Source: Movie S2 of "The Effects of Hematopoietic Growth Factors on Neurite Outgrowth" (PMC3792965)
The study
The authors culture primary cortical neurons from embryonic day 18 Sprague-Dawley rats and test whether two blood-cell growth factors, stem cell factor (SCF) and granulocyte colony-stimulating factor (G-CSF), affect neurites, and through which signalling.

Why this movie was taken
It is the SCF+G-CSF condition in a set of three; the companion movies show medium alone and SCF+G-CSF with an NFκB inhibitor. Cells were seeded sparsely on a poly-D-lysine-coated glass-bottom dish, and treatment was given 8 h after seeding (10 ng/ml each is the stated default dose). Single panel, bright field, no fluorescent marker, 40x air objective on a confocal microscope, 37°C and 5% CO2. The paper says recording ran from 8 to 26 h after seeding, one image every 30 min; the file has more distinct frames than that implies, so the time per frame is uncertain. No clock is printed. Scale bar 25 µm.

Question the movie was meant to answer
How do the shape of a neuron and any neurites it has behave over these hours in the presence of SCF+G-CSF?

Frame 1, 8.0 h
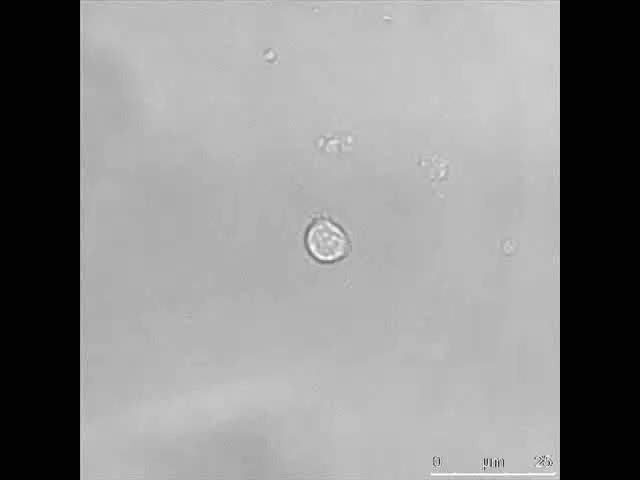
A single embryonic cortical neuron sits almost alone on poly-D-lysine, having lost its original processes when the tissue was dissociated, and must rebuild its polarity without contact from neighbours. In other cultures of embryonic cortical and hippocampal neurons, the cell first attaches and puts out actin-driven filopodia and lamellipodia. Microtubules then invade some of these protrusions and stabilise them as minor neurites, one of which later outgrows the rest as the axon. The positively charged coating offers adhesion but little directional instruction, so where neurites emerge depends largely on the cell's own cytoskeleton and signalling. The experiment asks whether SCF, acting through the receptor tyrosine kinase c-Kit, and G-CSF, acting through its cytokine receptor, push this programme forward; the NFκB inhibitor companion tests one possible downstream route.

At the start of treatment the neuron is still at the earliest stage. Its soma is compact, about 9 µm across, with a smooth, refractile margin that suggests an intact, barely spread cell. It has no neurite, only tiny irregular projections along one edge, possibly nascent filopodia or adhering membrane fragments. The granular clusters nearby have no clear cell outline and are probably remnants of dissociated or dead cells. No growth factor effect can be judged yet.

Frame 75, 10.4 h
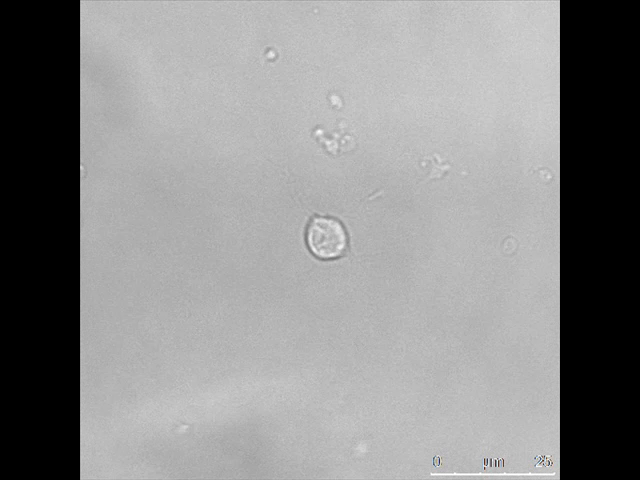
The neuron is probing its surroundings with its actin cytoskeleton but has not yet committed to a neurite. Hair-thin processes, about 5 µm long, leave the soma at successive sites: two appear on one side at about 9.6 h, and another emerges from the lower flank by 10.0 h, when the first pair is no longer evident. This turnover fits filopodia, or folds in a very thin lamella, that assemble and retract before microtubules can stabilise them. Faint arcs and a short rod several micrometres from the soma could be ruffles at the edge of such a lamella, which bright field barely reveals, though drifting fragments are also possible.

The soma stays in place at nearly the same size, but its outline becomes more angular, with small corners where membrane probably pulls against local adhesions. That supports a live, attached cell with an active cortex. Without the control, this activity cannot be credited to SCF+G-CSF.

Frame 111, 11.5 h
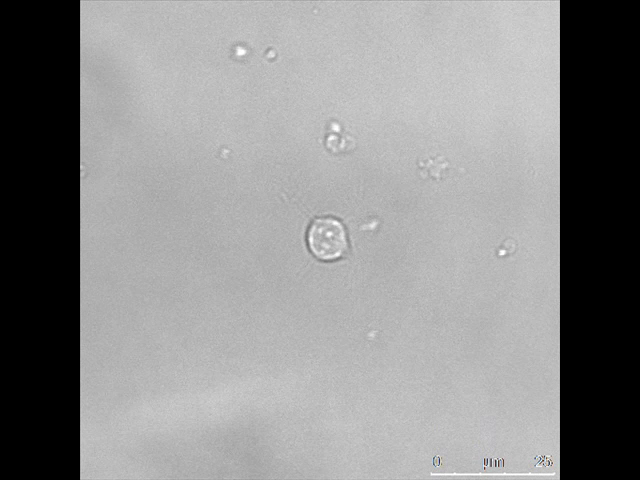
The neuron is still anchored and exploring, now through faint radial extensions, but none has thickened into a neurite. By 11.3 h a hair-thin line runs about 7 µm from one upper shoulder of the soma to a small arc, and fainter lines fan out from the lower flanks. This pattern fits actin ribs or filopodia within a very flat lamella, with the arc as a possible ruffle at its edge, and so strengthens the earlier lamella reading. No microtubule-filled shaft is evident.

The soma keeps its size and position while one upper corner smooths out and the lower one persists, probably because tension shifts between local adhesions. Its granules rearrange, consistent with organelle movement, though a small focus change could contribute. The earlier rod is gone by 10.9 h, and a brighter body later lies beside the soma; because similar particles appear far from the cell, both are more likely drifting fragments than ruffles.

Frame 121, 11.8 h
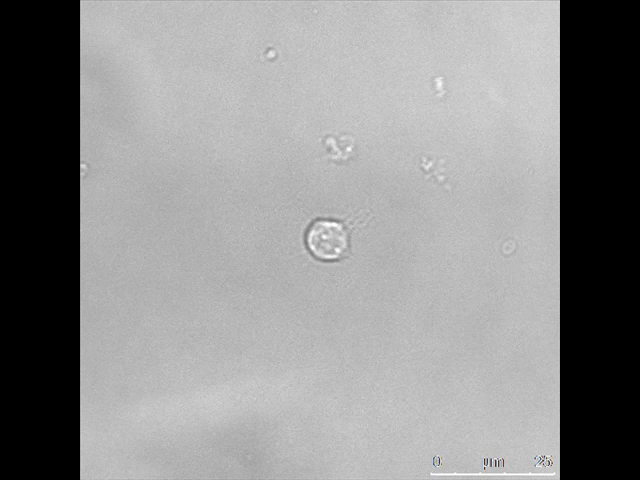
The neuron has shifted its protrusive activity to the opposite upper shoulder of the soma, so it is still sampling directions rather than stabilising a neurite. Two or three fine, wavy lines now extend about 5 µm from that shoulder, while the straight line and arc on the other side have faded. The parallel, rippled form suggests folds in a thin lamella or a small group of filopodia, probably driven by local actin assembly; it lacks the even, thick shaft expected once bundled microtubules enter. The soma's dark rim is weaker where the lines emerge, consistent with membrane flattening there, though focus may contribute.

The bright body beside the soma at 11.5 h is gone, and the wavy lines now reach its former position. The earlier preference for a drifting fragment is therefore less secure: it could have been a raised ruffle, although other debris also moved or disappeared. Soma size and position remain steady.

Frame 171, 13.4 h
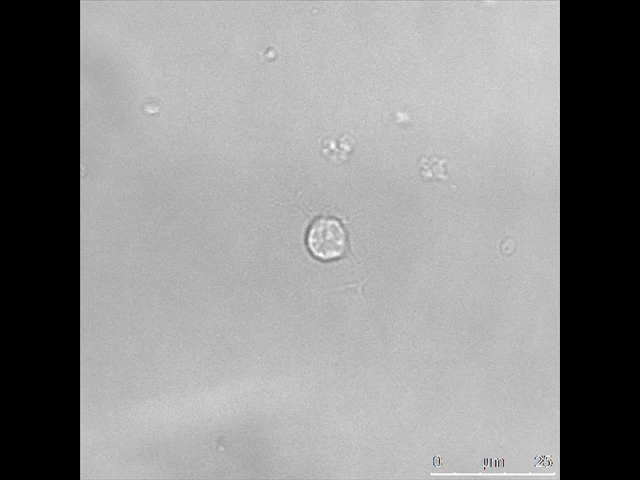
The neuron begins to favour particular directions, with one protrusion site lasting longer than its predecessors. After the wavy lines fade, fine processes appear on the opposite upper shoulder by 12.4 h. They lengthen by 12.9 h and are still there at 13.4 h as a forked extension reaching roughly 5-9 µm. The same site may be protruding repeatedly, or adhesions and early microtubule entry may be stabilising it; it remains too thin to call a neurite.

At 12.9 h the soma also stretches toward this site, while a faint line extends about 10 µm from the opposite lower flank. This suggests tension between two opposed adhesive regions, but the elongation is transient, as the soma is rounder again by 13.4 h. Short processes now leave the other shoulder and the lower flank, and a Y-shaped ridge lies about 5 µm beyond the soma. The ridge is probably a fold or ruffle in an otherwise invisible lamella, though its connection to the cell is not resolved. Exploration has become more multipolar, without axon selection.

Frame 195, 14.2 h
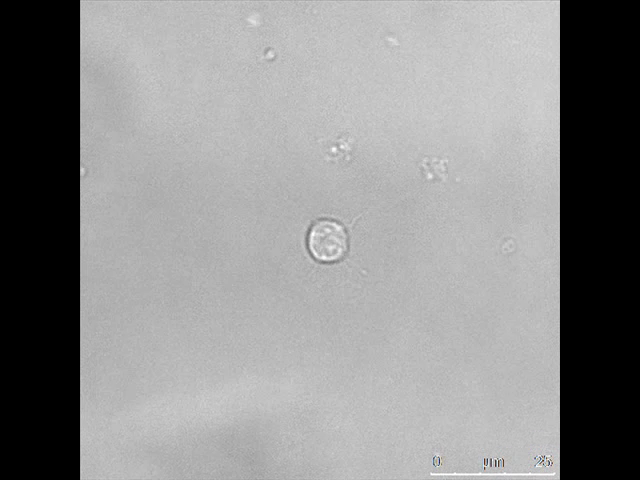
The neuron gives up the direction it seemed to be favouring, so the 13.4 h suggestion of a preferred site was premature. The forked extension on one upper shoulder is reduced to a faint ridge, detached from the soma, by 13.8 h and is gone by 14.2 h. Its actin was probably disassembled or drawn back before microtubules could consolidate it. The Y-shaped ridge beyond the lower flank also disappears by 13.8 h, as expected of a transient fold or ruffle.

Meanwhile, a single fine process persists on the other upper shoulder and reaches about 4-5 µm at 14.2 h. It could be one surviving filopodium or repeated protrusion there, since the frames from 13.8 to 14.1 h are almost identical and add little independent evidence of stability. Faint radial lines and arcs now fan out below the soma, consistent with a spreading, ribbed lamella. The soma stays anchored and similar in size, with no neurite shaft and no clear sign yet of accelerated outgrowth.

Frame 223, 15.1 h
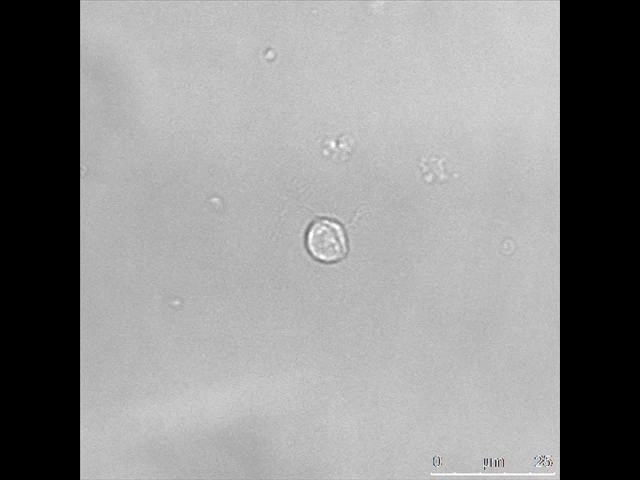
The neuron swings its exploratory activity across the soma while keeping one site in use. Between 14.7 and 14.8 h the faint fan below the soma disappears, and delicate lines and arcs appear around the opposite upper shoulder, up to about 8 µm out. Probably the lamella withdrew or flattened on one side while actin-driven ruffling or spreading resumed on the other, although a slight focus change could alter how much of so thin a sheet is visible.

The fine process on the other shoulder survives, still about 5 µm long but now paired and wavy. Its site has outlasted the earlier forked extension's surroundings, yet the changed form suggests remodelling or renewed protrusion rather than a microtubule-filled shaft. The soma flattens on that flank and gains a lower corner, consistent with cortical tension between adhesions.

The frames before and after this step are nearly identical, so they add little evidence of stability. There is still no neurite.

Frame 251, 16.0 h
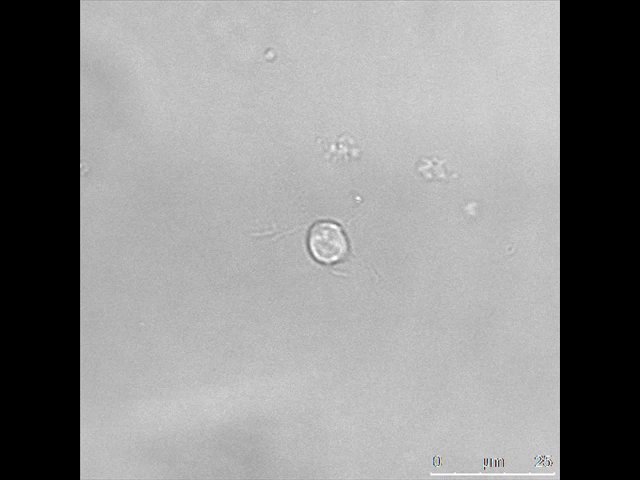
The neuron now sends out its longest process so far, a forked, hair-thin extension reaching about 12 µm from the upper flank, farther than the soma is wide. It is absent through 15.6 h and present at 15.7 h, on roughly the side where faint arcs lay at 15.1 h. Local actin-driven growth could explain it, but so could a fold, or a retraction fibre left as an unseen lamella withdrew. It lacks an even, thick shaft, so it is at most a candidate neurite.

Other directions remain active: a short process develops below the soma, a fainter line runs about 8 µm from the lower flank, and the long-used opposite shoulder keeps only a thin, weak line. The soma first sharpens at its corners, then rounds, probably as cortical tension redistributes.

Frames from 15.3 to 15.6 h and from 15.7 to 16.0 h look like repeats, so the new process's persistence is untested.

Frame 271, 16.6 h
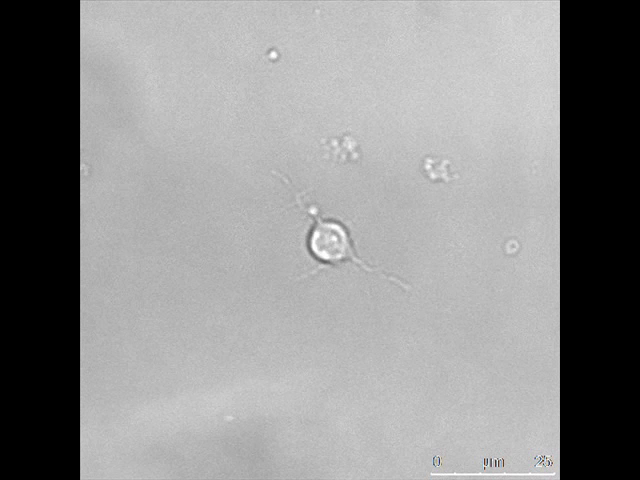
The neuron breaks its round symmetry, extending two nearly opposite processes that are its first convincing candidate neurites. The 16.0 h candidate proved transient: by 16.2 h that forked process had shortened to about 6 µm beside a faint fan, while the soma tapered toward the opposite lower flank. At 16.6 h a continuous process about 14 µm long leaves that tapered corner, looking thicker and more even than any before. Microtubules may have begun to support it, but its firm look cannot show this, because the focus shifts in the same step: a particle lying far from the cell brightens about threefold.

The opposite process reaches a similar distance but is fainter and interrupted, with side twigs and a bright bead near its base, perhaps a swelling with organelles or adhering debris. Both appear between successive distinct exposures, about half an hour apart, so steady tip growth would have to approach 30 µm/h. More probably, some thin process or lamella was already there, poorly visible at the earlier focus, and condensation of the lamella into shafts may contribute, as in other young neurons. A third process, about 6 µm, remains minor. No axon is identifiable, and growth-factor dependence still needs the control.

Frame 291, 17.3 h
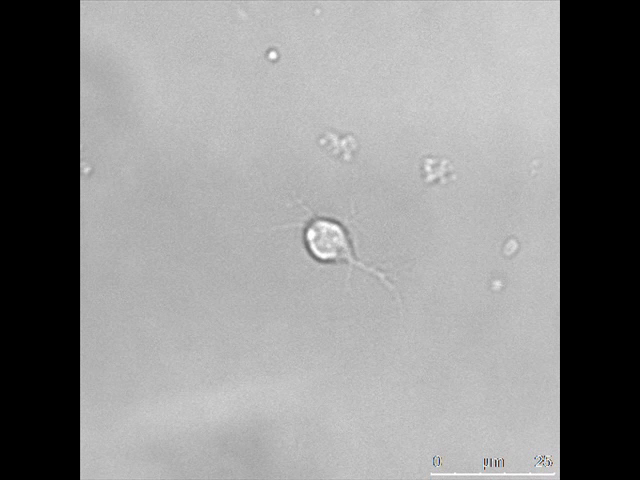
The neuron resolves its two-sided symmetry in favour of one process, the first to survive a visible remodelling step. The continuous process at the tapered corner keeps a clear shaft for about 9 µm. Fine twigs then spread from it, and a thin end curves away from the earlier straight path, giving a total length of about 15 µm. This resembles a small growth cone splaying filopodia and steering, possibly with microtubules holding the shaft while actin reshapes the tip. Because length barely changes, this is persistence and redirection rather than clear elongation.

The soma draws out into a teardrop toward this process, suggesting that its base is widening or under tension. The opposite candidate gives way to two hair-thin processes of about 6-7 µm and loses its bead. Focus is nearly the same as at 16.6 h, so this loss is probably real. A bright spot now lies at that edge of the soma, so the bead may have been drawn in, although detached debris is equally possible.

All this occurs in one step at 17.1 h, between exposures about half an hour apart. The neuron now has a leading neurite, not yet a proven axon.

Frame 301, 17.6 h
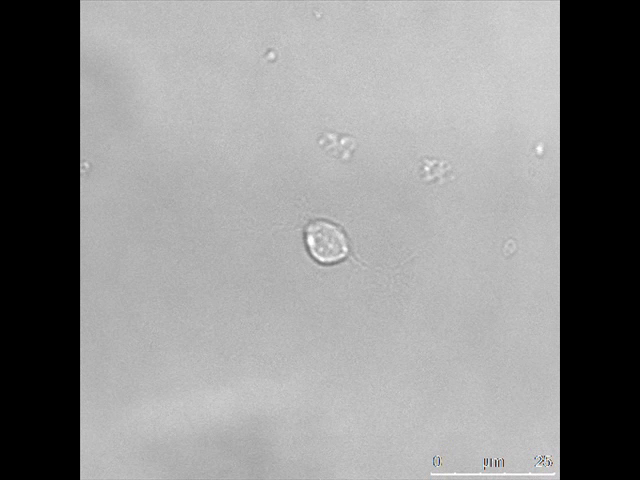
The neuron probably keeps its leading neurite, although the process is now much harder to see. Only about 5 µm remains distinct at the same soma corner. Beyond it lies a fine mesh, around the place where the clear shaft ended at 17.3 h, with one line veering away from the earlier curved tip and ending about 14 µm from the soma. The mesh is best read as the growth cone and its filopodia, perhaps spread into a flat, ribbed lamella that is sampling a new direction.

The focus moves in the same step: a particle far from the cell loses about half its brightness, and the soma rim and debris lose contrast. A thin, transparent process fades under that change without retracting. Partial withdrawal that left fibres behind is still possible, but the thinning says nothing reliable about microtubule support.

The soma loses the drawn-out tip of its teardrop but stays slightly oval along the neurite axis, so some pull may continue. The opposite processes also fade to faint lines and a small ruffle, as expected if focus is largely responsible. The protrusion site survives, while the length and firmness of the neurite are uncertain.

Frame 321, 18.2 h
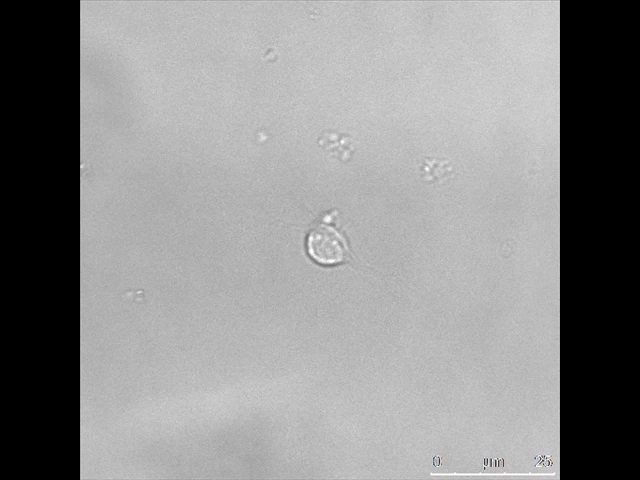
The neuron still protrudes at its leading corner, but the neurite there is at the edge of visibility. By 18.2 h the short stalk has given way to a narrow wedge of fine lines, traceable for roughly 7-10 µm, and the broad fan and its veering branch have mostly faded. The distant particle has dimmed further, to a quarter or less of its 17.3 h contrast, a focus at which thin processes nearly vanish in bright field. Withdrawal therefore cannot be told apart from loss of contrast. The adjoining soma flank shows a second, parallel edge running into the wedge, probably a thin veil of membrane spreading from the cell body near the process base.

On the upper flank, a bright body about 2-3 µm long with a small side arm now touches the soma. It could be a bleb or raised ruffle, but other particles appear and vanish in the same step, so captured debris is at least as likely. Hair-thin processes still radiate nearby. The soma remains anchored and intact, with no axon established.

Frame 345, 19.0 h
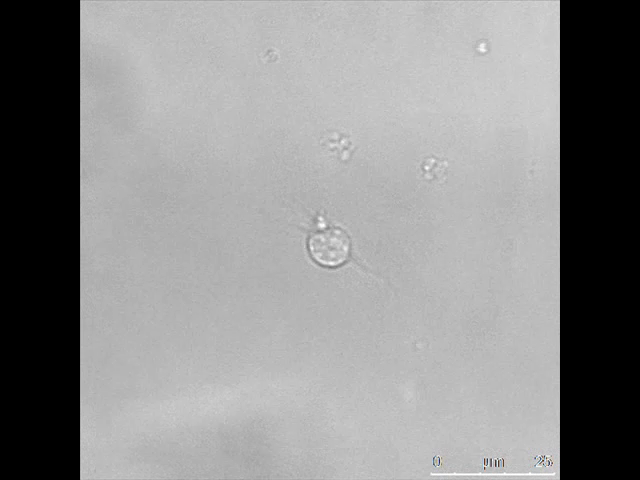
The neuron's leading neurite is visible again at the same soma corner, so it more probably persisted than regrew. At 18.6 h the wedge of fine lines has become a slightly wavy process about 13 µm long, with two parallel borders and a fine tip. It now shows darker than its surroundings, where at 17.3 h it was brighter, and the distant particle has changed in the same way; the focal plane has therefore passed through the process. The length matches that at 17.3 h to within a few micrometres, which fits a surviving neurite. The two borders could mark a flattened tube of membrane, or simply the edges of a slightly defocused shaft. The veil along the soma flank runs into its base.

By 19.0 h the veil is gone and the soma is round again at about 9 µm. The process looks straighter and narrower but can still be followed for about 12 µm to a fine end. Drawing the veil back into the cell under cortical tension would explain the rounding, without clear shortening of the neurite.

The bright body stays at the upper flank, now two-lobed and shifted, while free particles come and go. It is therefore probably cell-bound, as a bleb or captured debris. Fine processes persist beside it, but no axon has emerged.

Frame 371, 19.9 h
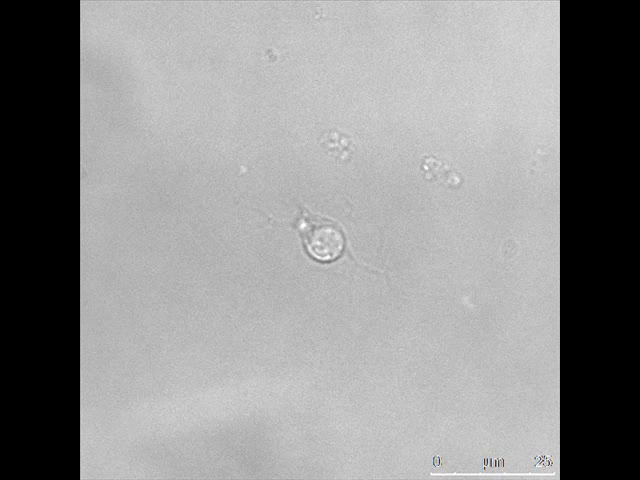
The neuron becomes two-sided again, now drawing its cell body toward the flank opposite the leading neurite. In one step at 19.5 h, the soma shifts about 1 µm and tapers into a cone, with a second edge wrapping its upper border. This is probably a membrane veil spreading from the body, or a neurite base forming under tension. Fine processes leave the cone, one a faint, beaded line traceable for roughly 10 µm.

The bright body moves about 4 µm to the cone's apex, so it travels with the cell surface. A membrane swelling or captured debris carried by cortical flow would both fit.

The leading neurite survives this pull: its base curves along the soma, and its shaft bends toward a small forked tip about 10-12 µm away, close to its earlier reach. The tip is probably anchored while the shaft is re-angled. Focus changes little in this step, so the new shape is probably real. The frames afterward repeat the same exposure, so the cone's durability is untested.

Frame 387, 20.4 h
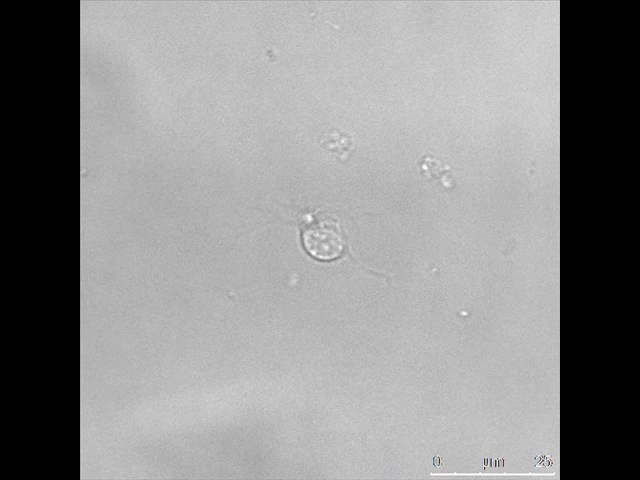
The neuron abandons the cone-shaped extension of its cell body but keeps the leading neurite on the opposite side. In one step at 20.0 h, the cone and its membrane veil give way to a crumpled cap, about 2 µm deep, on the upper flank. Cortical contraction probably drew the extended membrane back faster than it could be reabsorbed, leaving folds or ruffles. The bright body moves about 2 µm with this surface to one edge of the cap, again fitting a membrane swelling or captured debris. Several hair-thin processes fan from beside it, traceable for up to 10 µm, so actin-based exploration there continues.

The leading neurite still ends in a bent, possibly forked tip, about 10-11 µm from the soma and displaced outward by roughly 1 µm. Its distal segment is distinct while the middle is faint, probably where it is thin or out of focus. Survival through this remodelling supports an anchored neurite, but elongation is slight and no axon is established.

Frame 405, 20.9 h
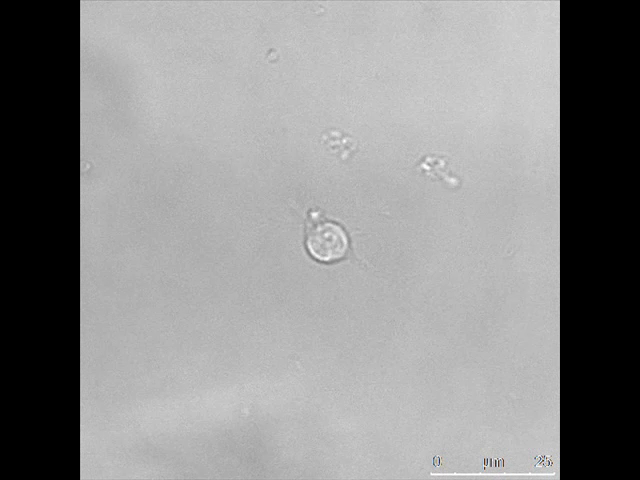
The neuron displays its most developed shape yet, and most of it then drops from view, more probably through focus than retraction. At 20.5 h the leading neurite has a continuous, even shaft that branches about 10-11 µm from the soma. One branch runs on to roughly 18 µm, perhaps farther as a very faint line, while others splay sideways like growth cone filopodia. The branch point lies about where the forked tip lay at 20.4 h, so the shaft itself has not clearly lengthened. A branched process also leaves the bright body on the opposite flank, and the soma stretches between the two, as expected if both anchor and pull. The body's place at that process's base favours a membrane swelling over captured debris.

By 20.9 h the soma is rounder, the body sits on a short stalk, and only about 4-5 µm of leading neurite remains visible, with hair-thin lines around the cell. A particle far from the cell brightens sharply at 20.5 h and loses most of that contrast at 20.9 h, so the fine branches are seen best, then worst, as the focus moves. Release of distal adhesions and actomyosin contraction could also have shortened the neurite, but this step cannot show it. The rounding may reflect some eased tension. No axon is secured.

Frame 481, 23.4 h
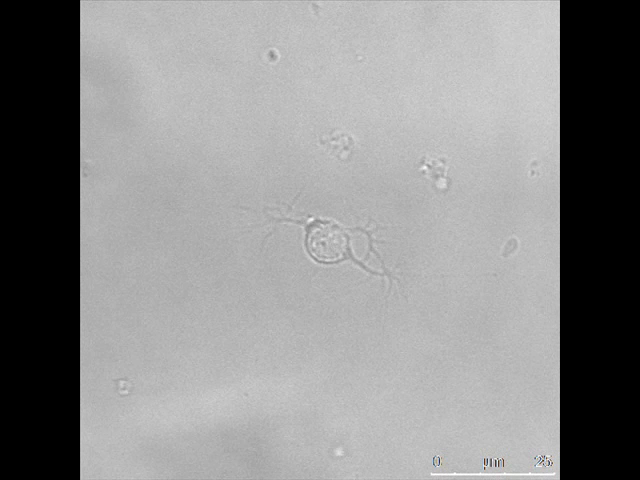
The neuron now holds a two-sided shape through successive, visibly different exposures, the best evidence yet of lasting minor neurites. The leading neurite is visible again by 21.4 h at its old corner, with its branch point at about the same distance as at 20.5 h, and stays continuous to 23.4 h. It very probably persisted through 20.9 h unseen. It now appears as a dark line whose contrast rises steadily as the focus drifts one way, so its firmer look is not by itself evidence of microtubule consolidation. The shaft does not elongate: it splays into filopodia about 8-10 µm out, and most tips reach about 14-16 µm.

Beside it, a second border leaves the soma and by 22.8-23.4 h curves down to join the distal shaft. It probably rims a thin lamella, with filopodia radiating from its outer edge, although a looping second process is possible.

The opposite process branches, bends and shortens at 22.8 h, then reaches about 14-15 µm. The bright body shrinks into its base, favouring a membrane swelling being reabsorbed. With similar shaft lengths on both sides, no axon has been selected.

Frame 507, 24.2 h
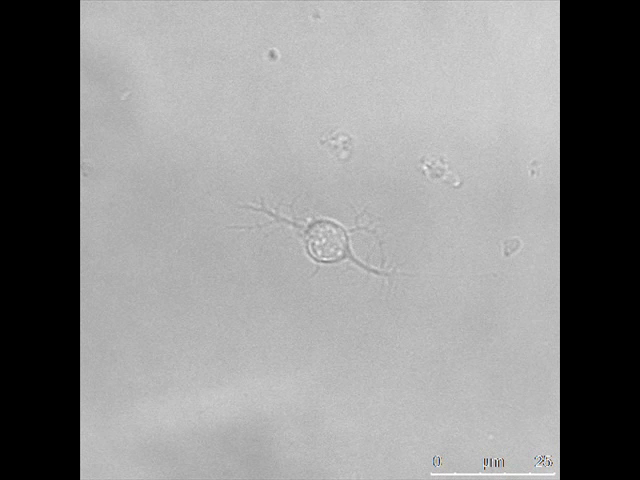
The neuron strengthens the neurite opposite its leading one while taking apart the membrane between the leading shaft and the soma. In one step at 23.8 h, the process opposite the leading neurite gains a thick, straight, continuous shaft with side twigs and two thin ends about 14-16 µm out. Focus changes little here, so the thickening is probably real. Length hardly changes, so this is consolidation, probably microtubules entering and bundling an actin-built process. The bright body at its base shrinks to a small bead and the crumpled soma margin smooths, as expected if spare membrane is reabsorbed.

On the other side, the oval bordered area collapses to a short branched process on the shoulder and a broken, wavy line still reaching the leading shaft. A thin lamella condensing and leaving fibres fits best; a remodelled second process remains possible.

The leading shaft stays about 9 µm long, but a hair-thin line runs on to roughly 30 µm from the soma. It was already faintly present at 23.4 h, so it is not new growth, and it could be a long filopodium or a retraction fibre. No axon is selected.

